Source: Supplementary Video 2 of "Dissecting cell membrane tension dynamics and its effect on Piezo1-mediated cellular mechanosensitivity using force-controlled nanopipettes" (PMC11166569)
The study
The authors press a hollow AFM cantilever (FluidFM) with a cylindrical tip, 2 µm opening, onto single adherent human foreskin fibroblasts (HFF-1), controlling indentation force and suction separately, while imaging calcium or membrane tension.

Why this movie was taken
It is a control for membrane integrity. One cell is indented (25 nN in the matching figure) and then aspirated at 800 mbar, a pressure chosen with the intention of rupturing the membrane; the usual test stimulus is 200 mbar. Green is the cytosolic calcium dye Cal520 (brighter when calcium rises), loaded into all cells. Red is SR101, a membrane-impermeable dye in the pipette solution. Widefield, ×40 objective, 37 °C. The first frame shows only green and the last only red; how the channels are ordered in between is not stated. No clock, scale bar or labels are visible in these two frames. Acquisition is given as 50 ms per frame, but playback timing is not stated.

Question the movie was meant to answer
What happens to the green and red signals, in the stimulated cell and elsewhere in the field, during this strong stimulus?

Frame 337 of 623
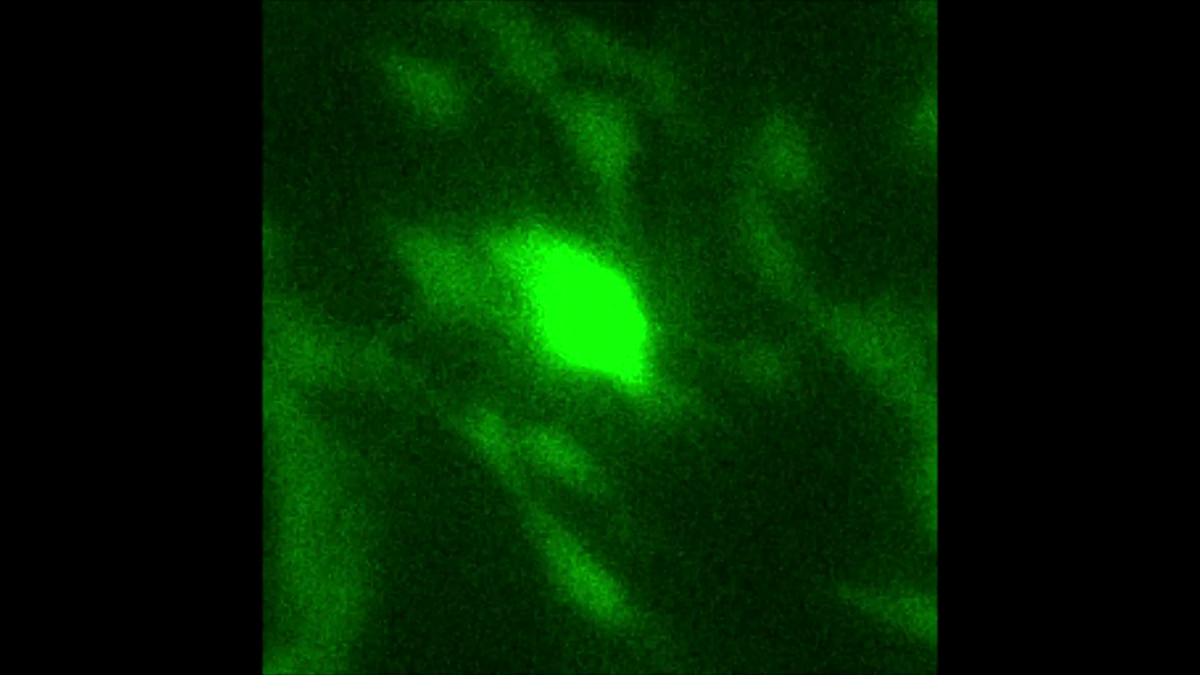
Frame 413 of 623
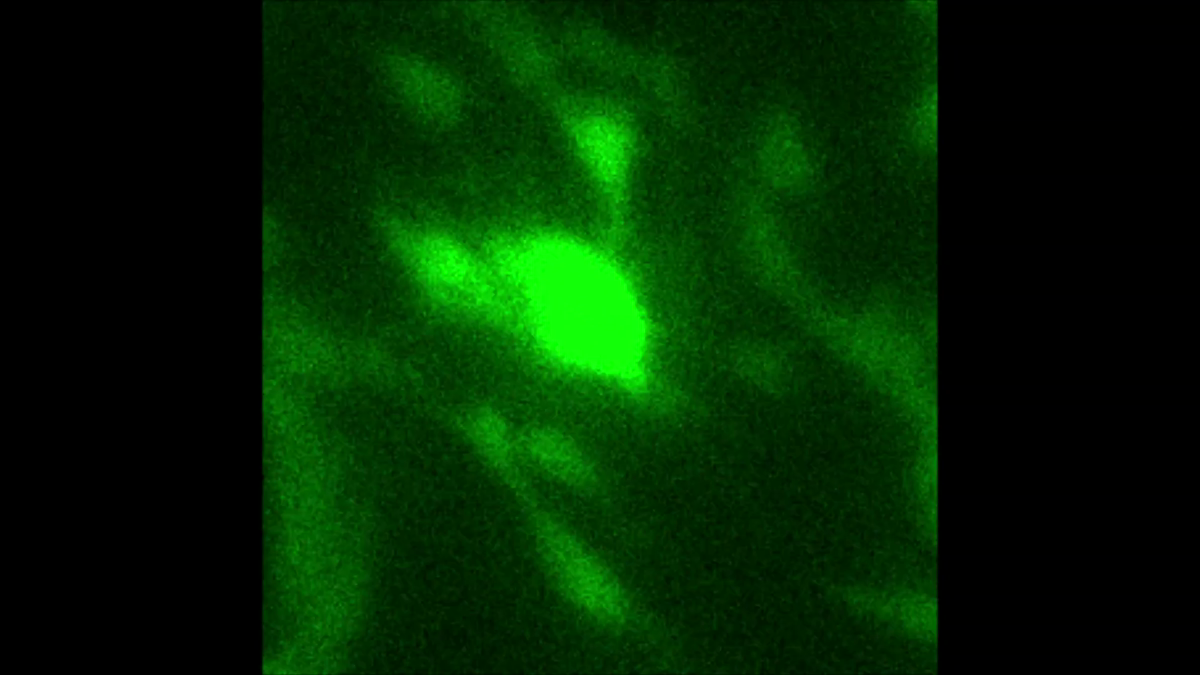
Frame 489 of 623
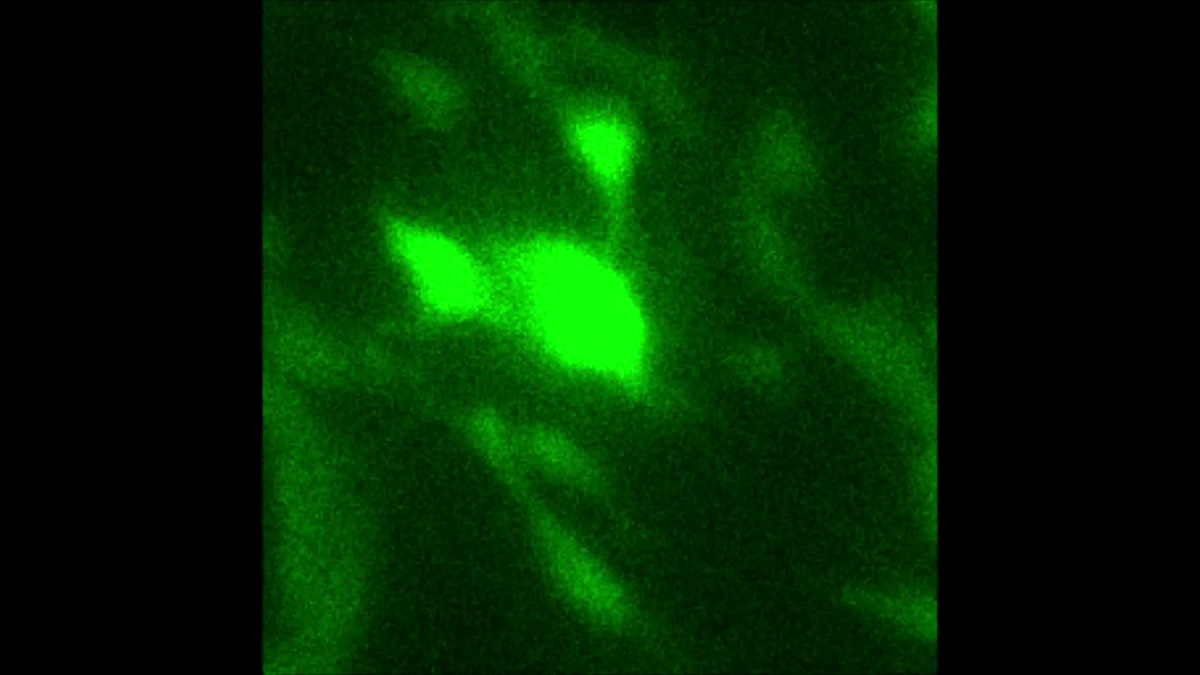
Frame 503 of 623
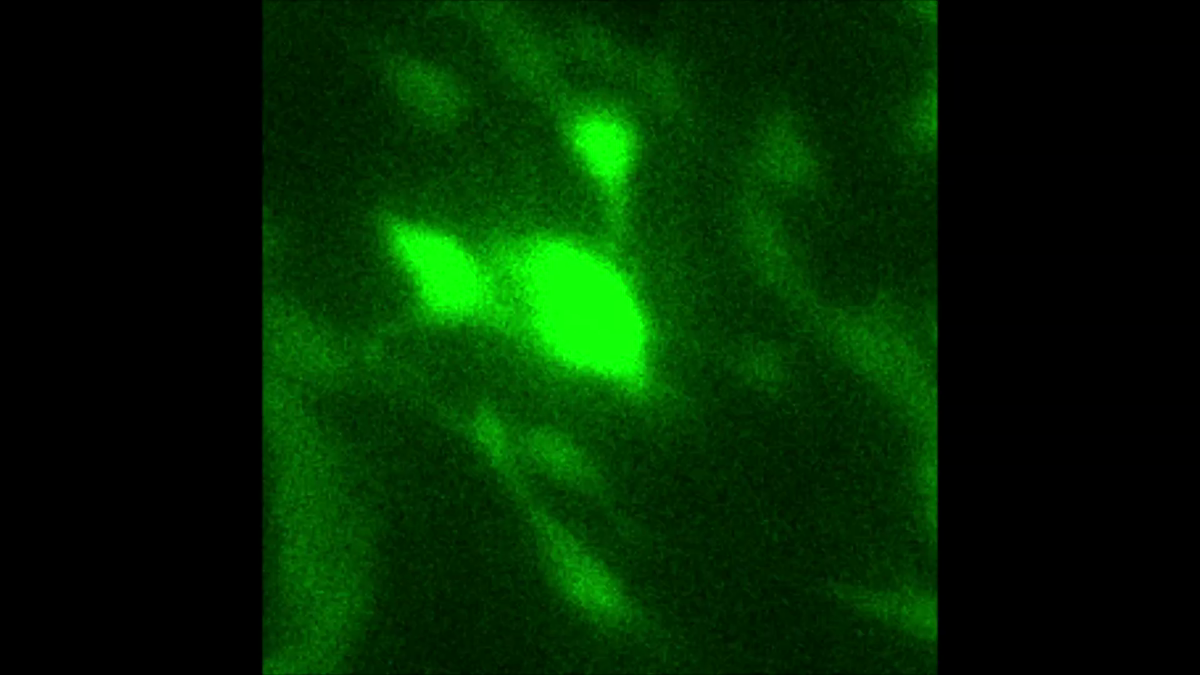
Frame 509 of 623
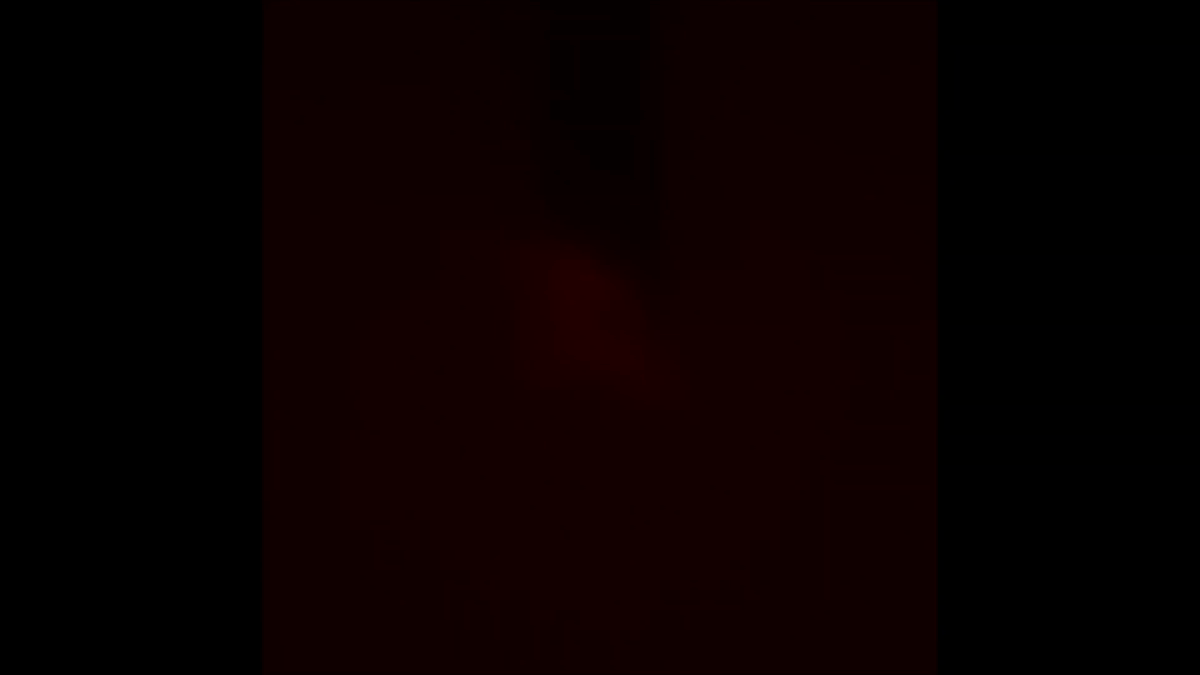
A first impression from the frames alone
Large calcium responses relayed from the torn cell into touching neighbours, starting at the contact. Frames: after the target surges (just after frame 255), Cal520 rises first at the process base (about 359) and then in that cell's body (about 371). The adjoining fibroblast follows from its contact side (about 375-385) to its far end (about 395). Both reach near saturation and stay high, while a small spindle cell close to the target but without clear contact stays flat. Known: IP3 and calcium can pass through gap junctions, and wounded cells release ATP. Inference: a junctional signal amplified inside the receiving cell fits the contact-first order and the large response better than passive leakage of calcium. For a membrane-integrity control this matters, because a single-cell stimulus becomes a multicellular one.

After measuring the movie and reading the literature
Torn fibroblast's calcium alarm reaches its nearest neighbours
In one movie, a few seconds after suction tore one skin fibroblast, calcium swept through both cells that appear to touch it, starting on the side facing the tear, but the movie cannot tell whether the signal crossed through cell-to-cell channels or through the surrounding fluid.

The tests that would decide the route, blocking gap junctions or ATP, marking membranes and tearing a second cell, cannot be run on these movies. What follows is one torn cell in one field.

When suction tears the central fibroblast, calcium dye jumps at the pipette at frame 257 and fills the cell. About three seconds later, on the supplement's clock, calcium climbs the thin process that meets the target, reaching a quarter of its surge at about frame 353 at the base and 375-387 in the body. The adjoining fibroblast follows, 377-393 on the facing side and 405-409 at its far end. Onset gradients in both cells run away from the target. The reader's order is real, with the adjoining cell starting slightly later than stated.

Counting the field after correcting for glare, 2 of 2 apparently touching cells roughly doubled, while 13 of 15 non-touching regions stayed flat. Three of those lie nearer the pipette than the responders' bodies, including the small spindle. Against a contact-only rule, two regions at the right border rose by 31% and 54%, one before the touching cells. They may be spontaneous or may show a signal that needs no contact with the target.

Other results also count against the reader. Much of the early slow rise is glare from the saturated target. 'Stay high' holds only to the end of the green clip: the next green panel of Figure 1e shows the process cell near baseline and the adjoining cell only slightly raised. The red dye filling the target was not detectably raised in either neighbour, a short and insensitive test.

The route stays open because the side touching the target is also the side facing the tear. Both a junctional signal and diffusing ATP predict the order. Spared nearer cells lean towards contact; the border regions lean away. In the two movies with intact targets separate neighbours stay flat, but none touches its target.

The source paper reports the event and credits ATP, times it and shows it in Figure 1e, without analysing direction or contact. In the nearest paper opened, tears in single corneal stromal fibroblast-type cells loaded with the same dye raised calcium in neighbours; apyrase reduced this in cultured human cells and a gap-junction blocker did not, though it shortened the reach in tissue. Astrocytes split the job: junctions near, ATP far.

I put ATP alone at about 45% and a junctional contribution at about 45%. The phenomenon is known; only its carrier here is open.

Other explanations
Gap-junction relay of IP3/calcium: about 45% in all (15% alone, 30% with ATP). For: 2 of 2 apparently touching against 0 of 3 nearer non-touching regions; the pipette keeps sucking, which might draw escaping cytosol away from the bath (inference). Against: no SR101 excess in either neighbour (adjoining 43.6 against local background 39-44; process body 19 against cantilever-shadow background 20; target 69), though about 4 s and a high background make this weak; 2 of 15 non-touching regions rose; contact unproven.
Passive leakage of target calcium or Cal520: about 5%. Against: long delay, steep surges largest in the neighbour bodies, return towards baseline in Fig. 1e.
Direct disturbance by the cantilever, whose shadow covers the process cell: about 3%. Against: about 3 s delay after the tear; adjoining cell lies outside the shadow.
Glare or display artefact: about 2%. Explains the slow pre-rise, not the surges.
Spontaneous activity: unlikely for both neighbours (flat in frames 1-255), but possible for the two border regions.

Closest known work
NEAREST OPENED: PMC7029045. Single-cell membrane tears in Cal-520-loaded human and mouse corneal stromal fibroblast-type cells raise calcium in neighbours; Cx43 present; in cultured human cells apyrase reduced responding number and area, 18a-GA did not; in human tissue 18a-GA shortened reach. Differs in laser tear and cell source, and already runs the proposed blockers. Left as new: only the within-cell near-to-far timing in two dermal fibroblasts after a suction tear, and the spared nearby regions, n = 1.
PMC11166569 (source, passages read): same event, credited to ATP.
PMC5640625 (opened): astrocytes; proximal persistent rises via gap junctions, distal transient rises via ATP. Same contact-versus-distance logic; different cells and stimulus.
PMC5769656 (passages read): wounded MDCK cells signal to neighbours by purinergic signalling.
PMC13738708 (abstract only available): endothelium; first-ring response blocked by carbenoxolone, farther spread needs ATP.
PMC11023258, PMC7771078: search listing only.

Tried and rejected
Duplicate or spliced frames: no near-duplicates in kept green frames; one fade and cut from green to red about frames 505-511. Glare as cause of the surges: rejected, though it spoils early onsets. Naive 5-SD onsets (277-333) rejected as glare-contaminated. Single radial front from the tear: poor fit across the two cells, not decisive. SR101 transfer to neighbours: none detected, weak test. Videos 1 and 3 as a contact test: not possible, no touching neighbours. Contact-only response: contradicted by 2 of 15 non-touching regions unless those are spontaneous.

